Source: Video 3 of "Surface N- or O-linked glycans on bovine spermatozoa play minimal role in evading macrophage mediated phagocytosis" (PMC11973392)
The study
The authors use enzymes to strip either N-linked or O-linked sugar chains from the surface of frozen-thawed Sahiwal bull (Bos indicus) spermatozoa, incubate the sperm with macrophages grown from the blood monocytes of Sahiwal cows (about 5-7 days in M-CSF), and test, mainly by flow cytometry, whether the surface sugars affect uptake of sperm by macrophages.

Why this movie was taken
It is the live view of the O-glycan-removed condition; two companion videos show sperm with an intact sugar coat and sperm without N-glycans. For this condition the paper selected neuraminidase A for 1 h, then O-glycosidase for 2 h; in the assay, sperm and macrophages were co-incubated for 1 h at 37 °C. Single-panel, greyscale bright-field view; no fluorescent marker is shown. When filming began, the frame interval and the scale are not stated, and no clock or scale bar is visible in the two frames checked. The file has 396 frames, only about 64 distinct, so many are repeats.

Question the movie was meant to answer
How do macrophages and sperm treated to remove surface O-glycans interact, and are sperm taken up?

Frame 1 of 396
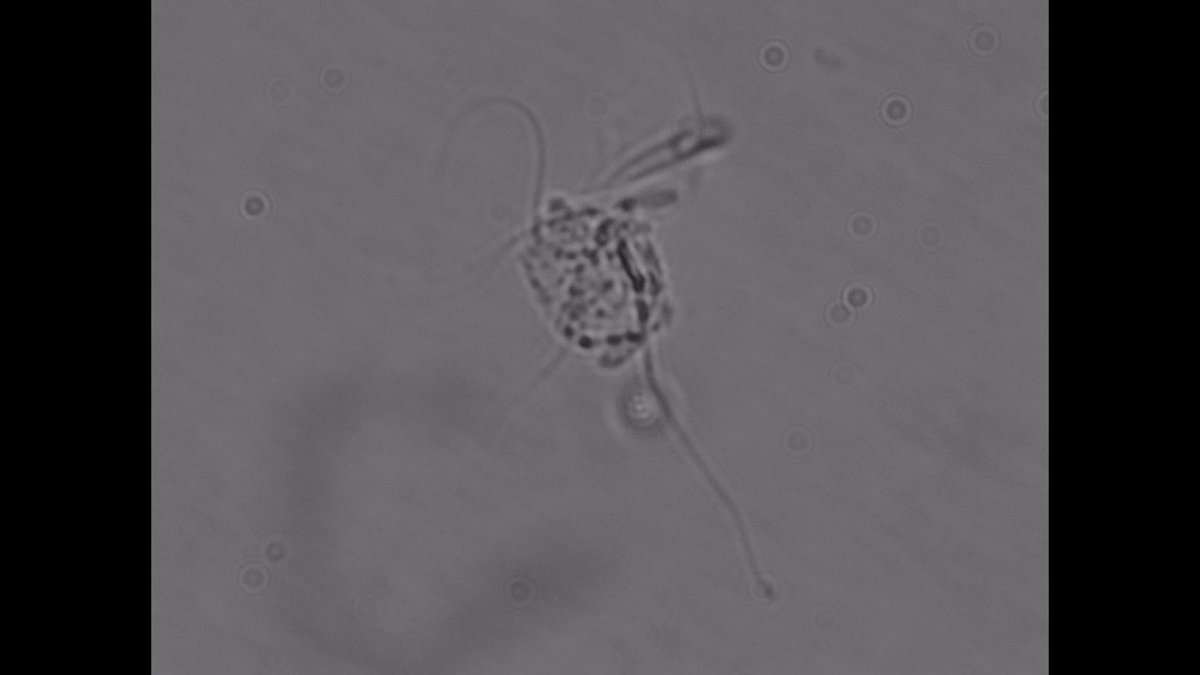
A macrophage has already gathered several spermatozoa when filming opens. The macrophage was grown from cow blood monocytes; the sperm are frozen-thawed bull cells treated to remove surface O-glycans. Each sperm carries a flat, paddle-shaped head, a mitochondria-wrapped midpiece and a long flagellum. Macrophages generally bind targets through surface receptors, then push actin-driven membrane around them and seal them into phagosomes, which fuse with lysosomes. Sperm sugars, especially terminal sialic acids, can mask underlying ligands or engage inhibitory Siglecs, so stripping them could alter recognition. Because neuraminidase precedes O-glycosidase here, loss of sialic acid alone could contribute to any effect.

The macrophage is rounded and packed with granules and vesicles, consistent with an active endolysosomal system. Fine flagella radiate from several sides of it, one arching away from its upper margin, while head-like profiles lie against or just beyond that margin, so multiple sperm appear attached. A dark rod within the cell outline may be a sperm head or midpiece seen edge-on, but bright-field cannot tell whether it is engulfed or lying above or below the cell. The long, knob-ended strand is probably a flagellum, though a macrophage process is possible. Binding is therefore well supported; completed uptake is not yet shown.

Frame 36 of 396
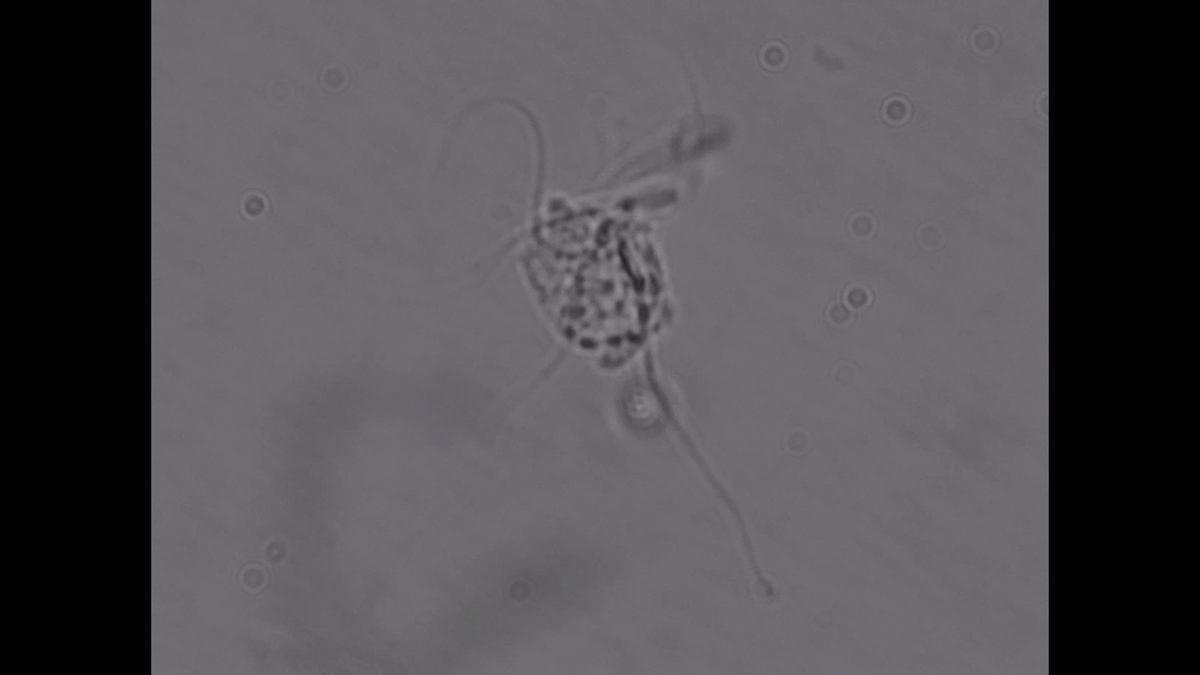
The macrophage keeps hold of its sperm but draws none of them visibly inward. The arched flagellum keeps the same curve and the sperm head at the upper margin stays put, so these cells are not beating appreciably and are probably immotile or tightly held. Freeze-thawing commonly damages sperm membranes and mitochondria, so poor motility need not result from O-glycan removal.

The exception is the outermost sperm group, whose slender profiles converge away from the macrophage on a dark hooked end with a fine tail beyond it; this could be two sperm, or one with its tail folded back. It stays sharp until late in the interval, then blurs abruptly while its neighbours remain clear. It has therefore probably tilted out of focus or pivoted on a looser attachment, through a weak flagellar beat or passive rocking. Blurring is not evidence of engulfment.

Far from the macrophage, beyond its flank, a blurred elongated body enters the field late in the interval and moves along it. It is probably a free sperm out of focus, and it touches nothing here. Within the macrophage, a few granules shift subtly while the dark rod stays in place. Uptake remains unresolved.

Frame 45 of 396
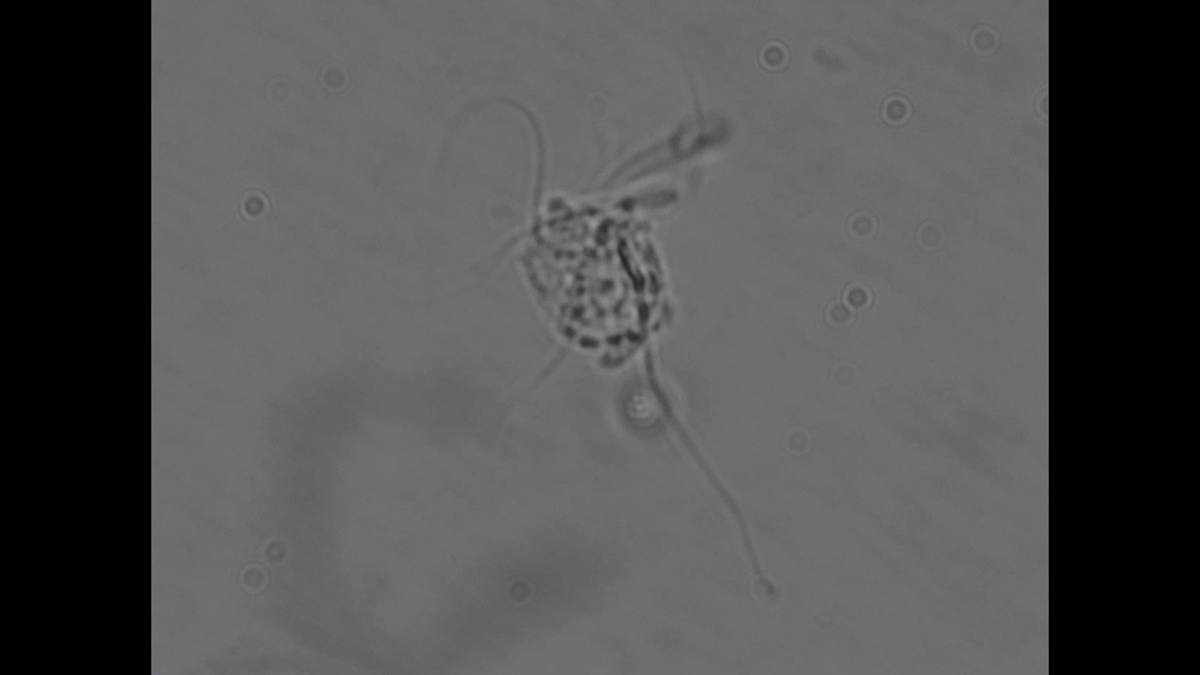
The outermost sperm group swings or tilts back toward its earlier position: its slender profiles and the loop near its far end, blurred before, are partly sharp again while neighbouring sperm barely change. This reversal favours rocking on a flexible attachment, driven by weak flagellar beating or fluid motion, over the macrophage pulling the group in. Contact therefore persists without visible ingestion of these sperm.

The macrophage keeps its outline and extends no obvious phagocytic cup around the head at its upper margin. Its granules change only slightly, as small vesicle movements or a shift in focus would produce. The blurred free body far from the cell keeps moving along the field without turning toward it.

The long strand runs in line with the dark rod inside the cell outline. Its exposed part is roughly four full bull-head lengths, or nearly 40 µm if heads are about 9 µm long (PMC9832681), plausible for much of a bull flagellum. Rod and strand may thus be one sperm with its front part within or over the macrophage and its tail outside; partial engulfment is possible, but unproven.

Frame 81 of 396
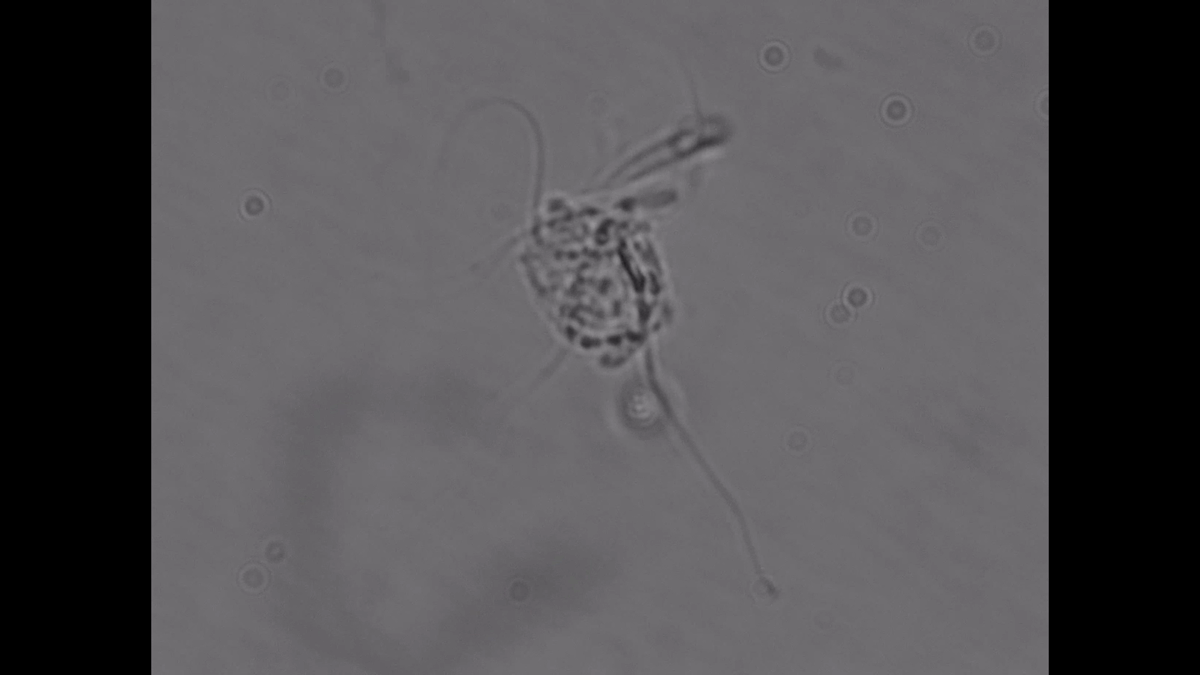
The macrophage reorganises its interior while its hold on the sperm stays the same. Granules in the middle of the cell change position and contrast, while the rim granules, the dark rod and the nearby flagella stay equally sharp. That favours real granule movement over the focus change suggested earlier. Living macrophages move endosomes and lysosomes along microtubules, but passive jiggling of granules could look similar at an unknown frame interval, so this neither proves the cell active nor shows that it is digesting a sperm.

The outermost sperm group sharpens early in the interval and then holds its position, so its rocking has subsided without the macrophage drawing it closer. The rod and its long strand do not shorten or slide inward either, so the possible partial engulfment has not visibly advanced.

The blurred free body far beyond the flank leaves the field without nearing the cell. By the last frame, another faint, slender body with a thickened end has appeared beyond the arched flagellum. It is probably a second free sperm passing out of focus. Its sudden arrival fits swimming or drift, and it has not touched the macrophage.

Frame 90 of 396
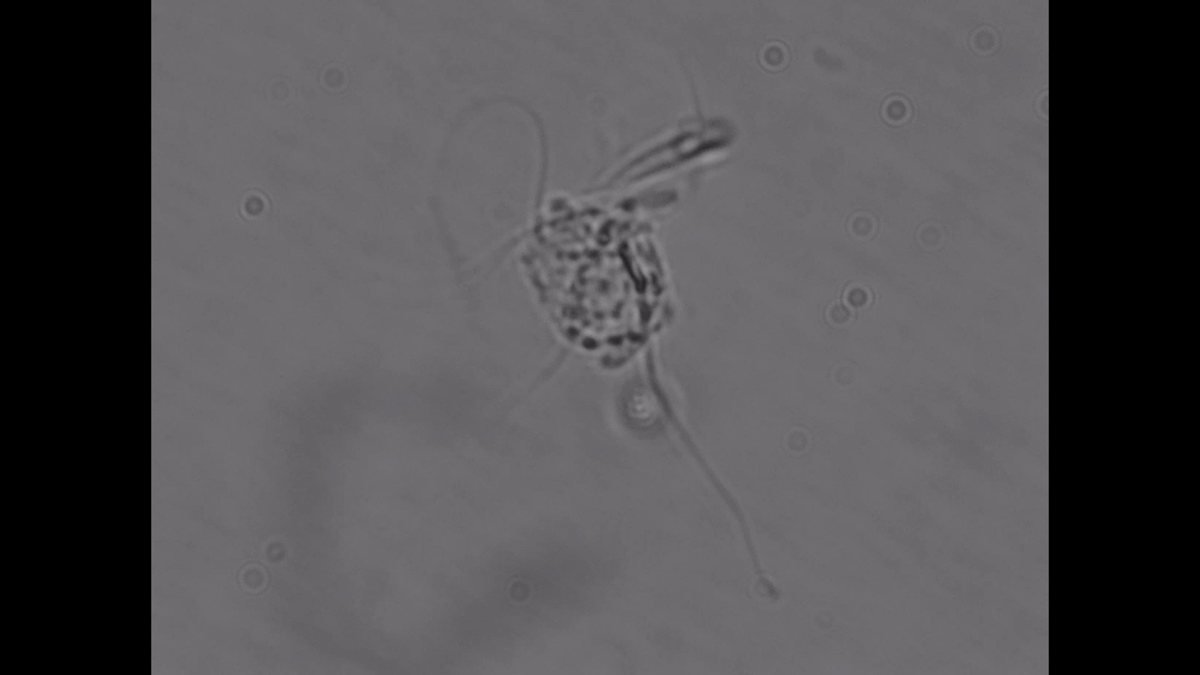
A free sperm has probably travelled in alongside the macrophage without yet binding it. The faint body seen beyond the arched flagellum is gone. A similar slender, thickened profile now lies beside the flagella on that flank of the cell, farther along the direction its thickened end was pointing. That fits a sperm swimming head-first or drifting past, slightly out of focus. The alternative is that the far end of the arched flagellum has come into focus, since the new profile almost continues its curve. If it is a swimmer, some sperm stayed motile after thawing and enzyme treatment, so the stillness of the held ones would owe more to damage or tight attachment.

The outermost group tilts slightly and shows its paired profiles more clearly, so its attachment still allows some rocking. Granules in the middle of the macrophage rearrange again, while the dark rod and its long strand stay put. Neither shows progress in engulfment.

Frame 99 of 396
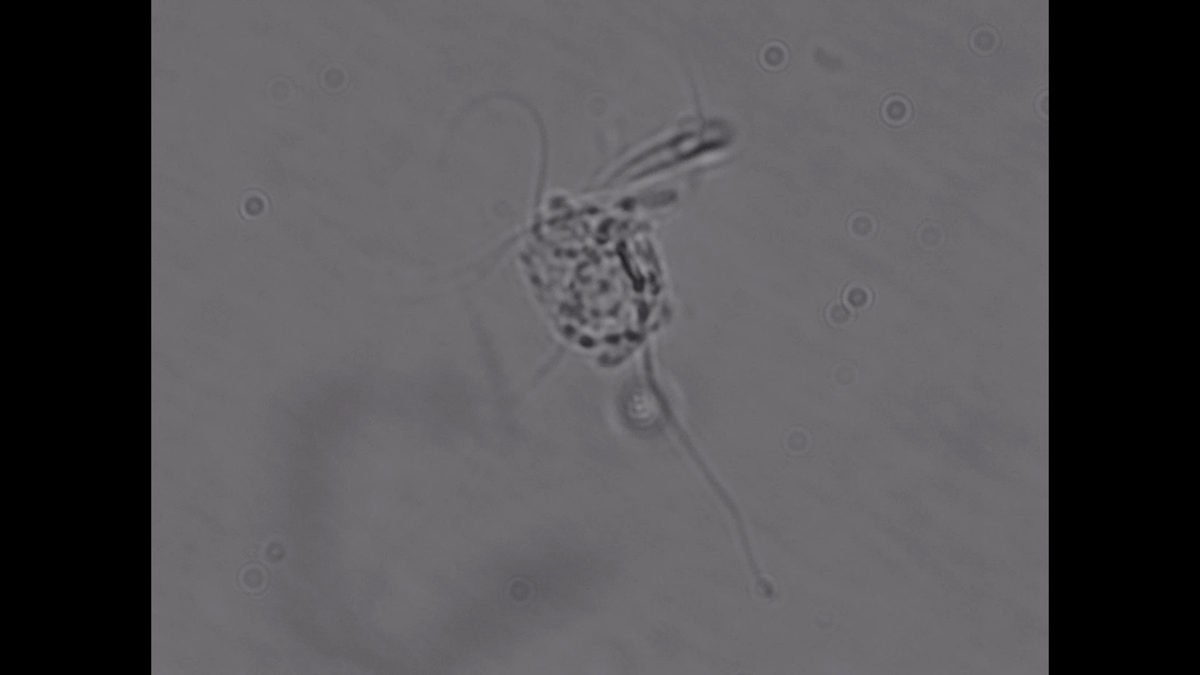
The free sperm passes along the macrophage's flank without being captured. Its faint, slender profile has moved about three sperm-head lengths beyond the flagella on that side, continuing its earlier course. This strengthens the passing-sperm reading over the alternative that the arched flagellum had come into focus: the apparent continuation of that curve has gone, while the arch itself remains. Active swimming is plausible, but drift is possible because no flagellar beat can be resolved. The sperm stays blurred, so it probably passes at another depth and may never touch the macrophage; its escape says little about recognition of O-glycan-stripped sperm.

The macrophage shifts slightly, and the dark rod and long strand move with it by about the same amount. This suggests both are mechanically coupled to the cell, though surface binding would give the same result as partial engulfment. The outermost sperm group barely moves, and no attached sperm is visibly drawn inward.

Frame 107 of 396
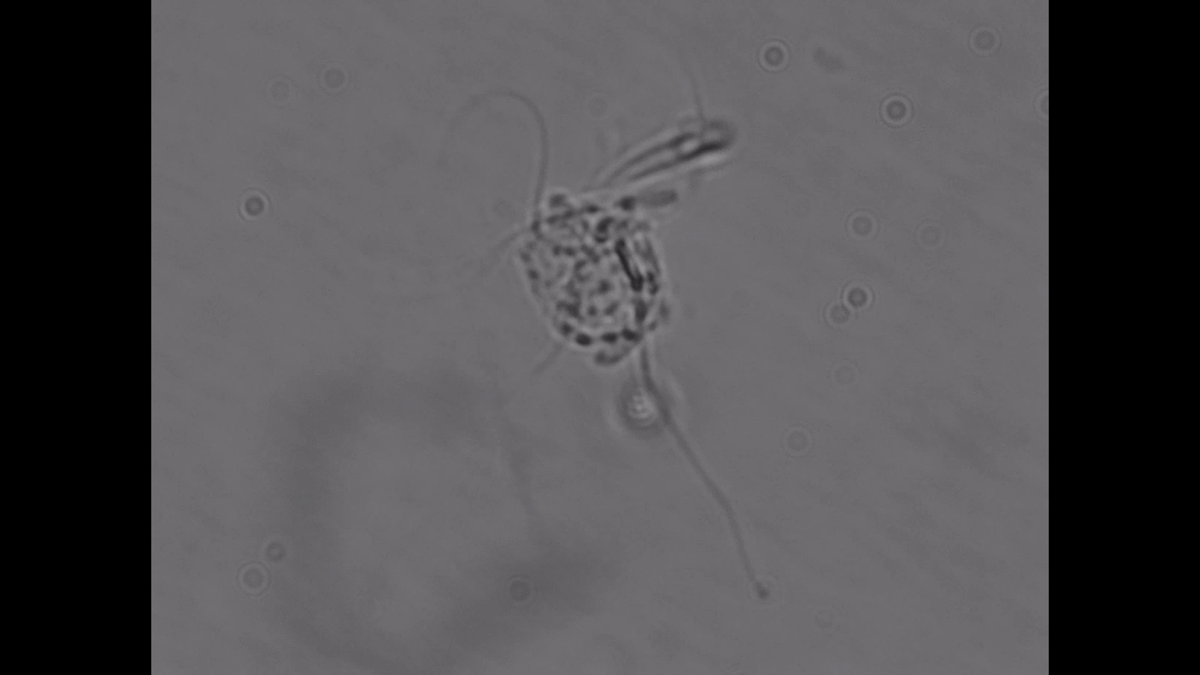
The passing sperm moves on along the macrophage's flank without being captured. Its faint profile lies nearly two head lengths farther along the same course, probably at a different depth because it stays blurred. It keeps its thick end in front and its long axis along its path, which fits forward swimming, though flow could carry it the same way. No macrophage process reaches toward it.

As it passes, the macrophage and the sperm it holds swing together by about one degree. The strand end of the cell moves toward the passing sperm while the sperm-bearing upper margin barely moves, so the complex pivots near that margin rather than crawling. The passing sperm may have tugged a held tail or stirred the fluid, but no contact can be resolved.

The dark rod turns with the cell, and the long strand's knobbed tip swings sideways by nearly a micrometre, as its distance from the pivot predicts. The strand is therefore mostly carried by the cell rather than bending by itself, which shows mechanical coupling but does not distinguish surface binding from partial engulfment. It is not being reeled in, and no attached sperm visibly advances into the cell.

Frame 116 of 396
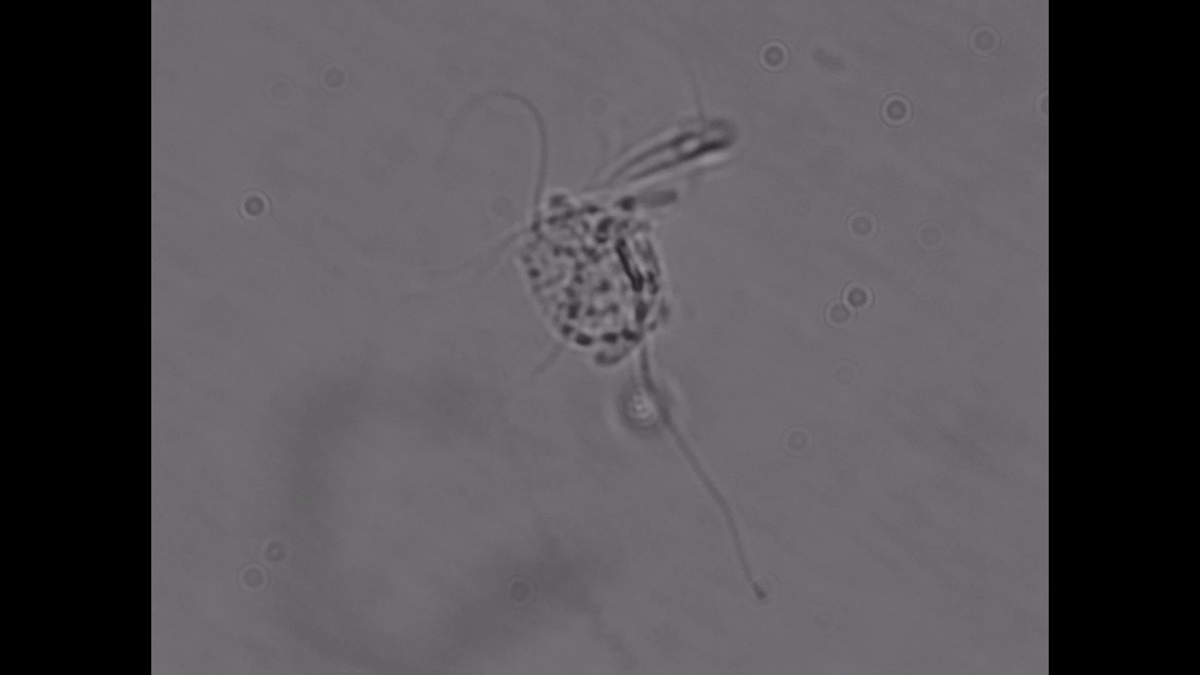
The free sperm clears the macrophage without being captured and turns slightly away. Its front lies about two bull-head lengths beyond its last position, at a pace similar to its previous steps, with a fine line trailing back toward the cell's flank. The trailing line is probably its own tail, which makes a second sperm drifting into focus unlikely. It crosses beyond the ends of the held tails in projection, but whether it touches them cannot be seen.

The macrophage and its sperm keep swinging in the direction that began as the swimmer went by. The knobbed tip of the long strand moves farther sideways rather than returning, and the cell's strand end stays displaced while its upper margin remains the pivot. The strand is carried with the cell; this is not traction by the macrophage.

Among the held sperm, a flagellum on the flank, below the base of the arched one, shows more of its length as a shallow curve. It has bent or tilted into the focal plane, so its outer part remains free while its base stays held.

Inside the macrophage, granules in the half nearest the strand regroup while the rim and dark rod keep their arrangement. No sperm is visibly drawn in, so uptake remains unproven.

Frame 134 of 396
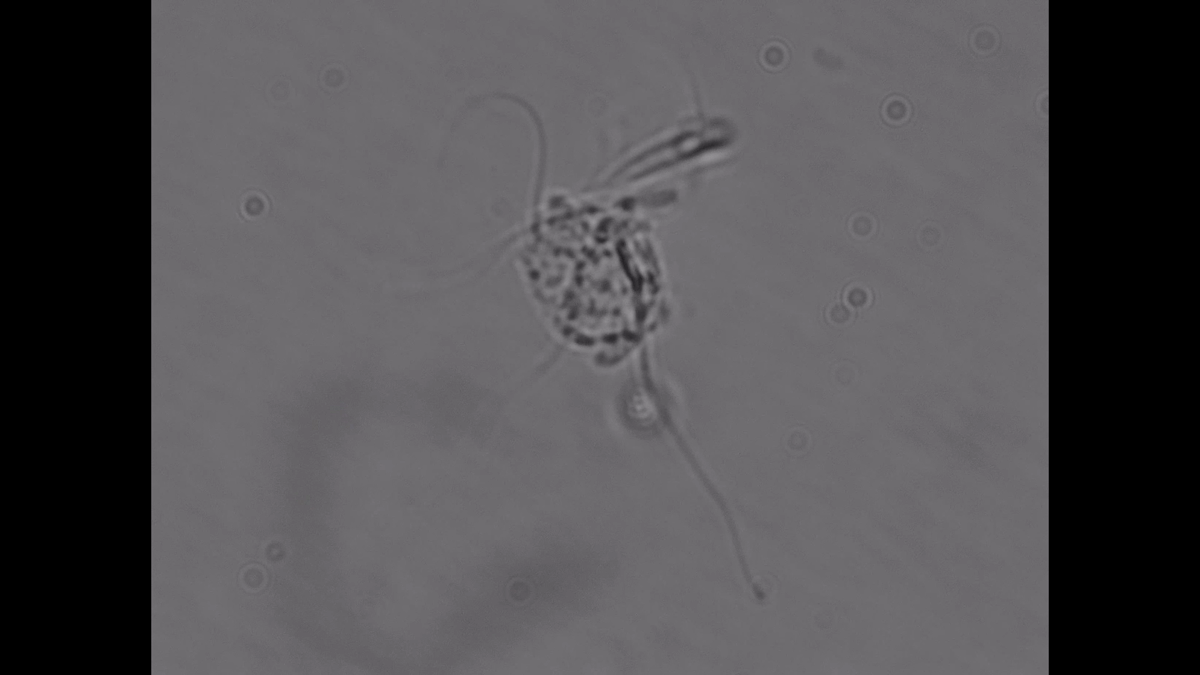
The macrophage keeps its sperm bound and goes on rearranging its interior, without visibly drawing any of them further in. Granules regroup in its middle and in the half facing away from the dark rod, where a paler patch opens, while the rim granules near the strand and the rod itself hold their places. This is consistent with continuing granule movement, not a forming sperm-containing phagosome.

The swing of the whole complex reaches its limit and holds: the cell has turned about 1.3 degrees about its upper margin, and the long strand's knobbed tip lies about a micrometre to the side of where it began, with no further inward movement. The displacement stays after the passing sperm has gone by, so it is not simply a momentary push by that swimmer. It may reflect a slow return on elastic attachments or continued fluid motion.

The flank flagella below the arch shift slightly, so their outer lengths remain free to flex while their bases stay held. The free sperm itself carries on in the same direction and leaves the field without being captured. Binding persists; uptake remains unproven.

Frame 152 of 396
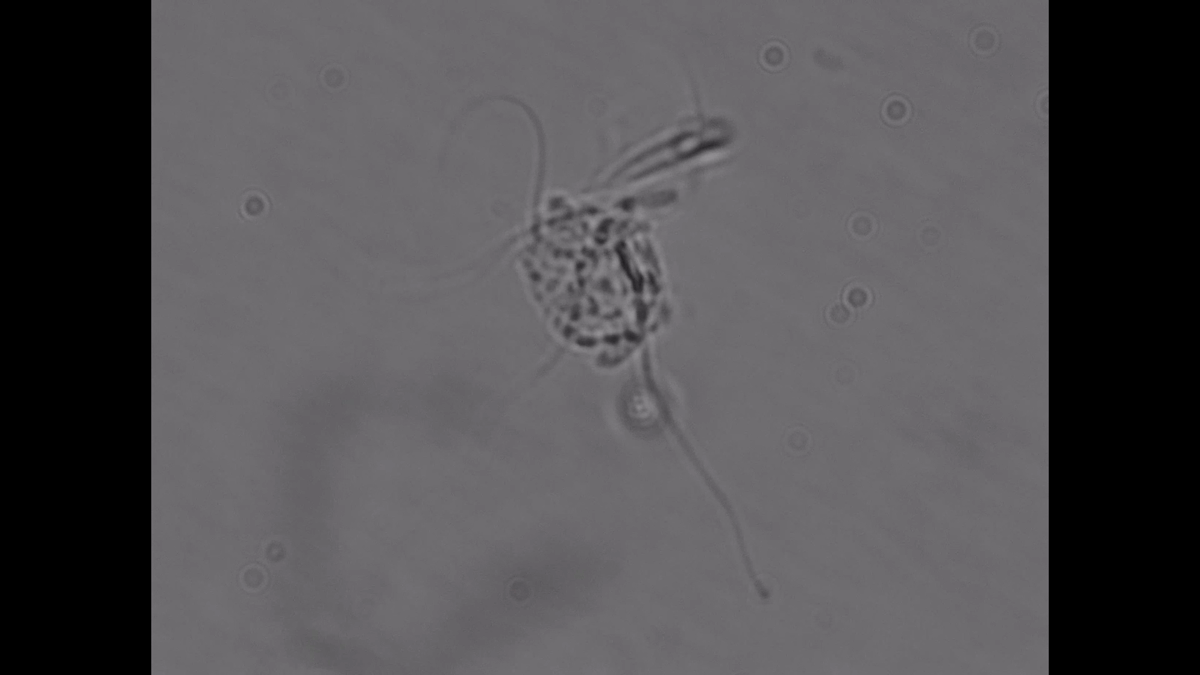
The macrophage keeps its sperm tethered at the surface while its granules continue to move, and none of the sperm advances inward. Granules regroup around the middle of the cell, and the paler patch that had opened in the half facing away from the dark rod partly fills with small granules again. Its short life argues against a growing phagosome or vacuole, though small focus changes could contribute.

The whole complex begins to swing back: the knobbed tip has recovered nearly half of its sideways displacement, and the cell's strand end returns with it. A slow return to the starting position fits recoil of elastic attachments, or the fluid settling, better than steady pulling by the macrophage. The strand does not shorten and the dark rod stays coupled to the cell.

The flank flagella below the arch spread slightly, so that two shallow curves are easier to tell apart. At least two tails therefore probably emerge there, held near their bases and free farther out.

Far from the cell, a blurred elongated body enters again where one crossed early in the movie, moving the same way. It may be the same sperm returning. Stable binding remains the best-supported reading; the rod's possible partial engulfment shows no progress.

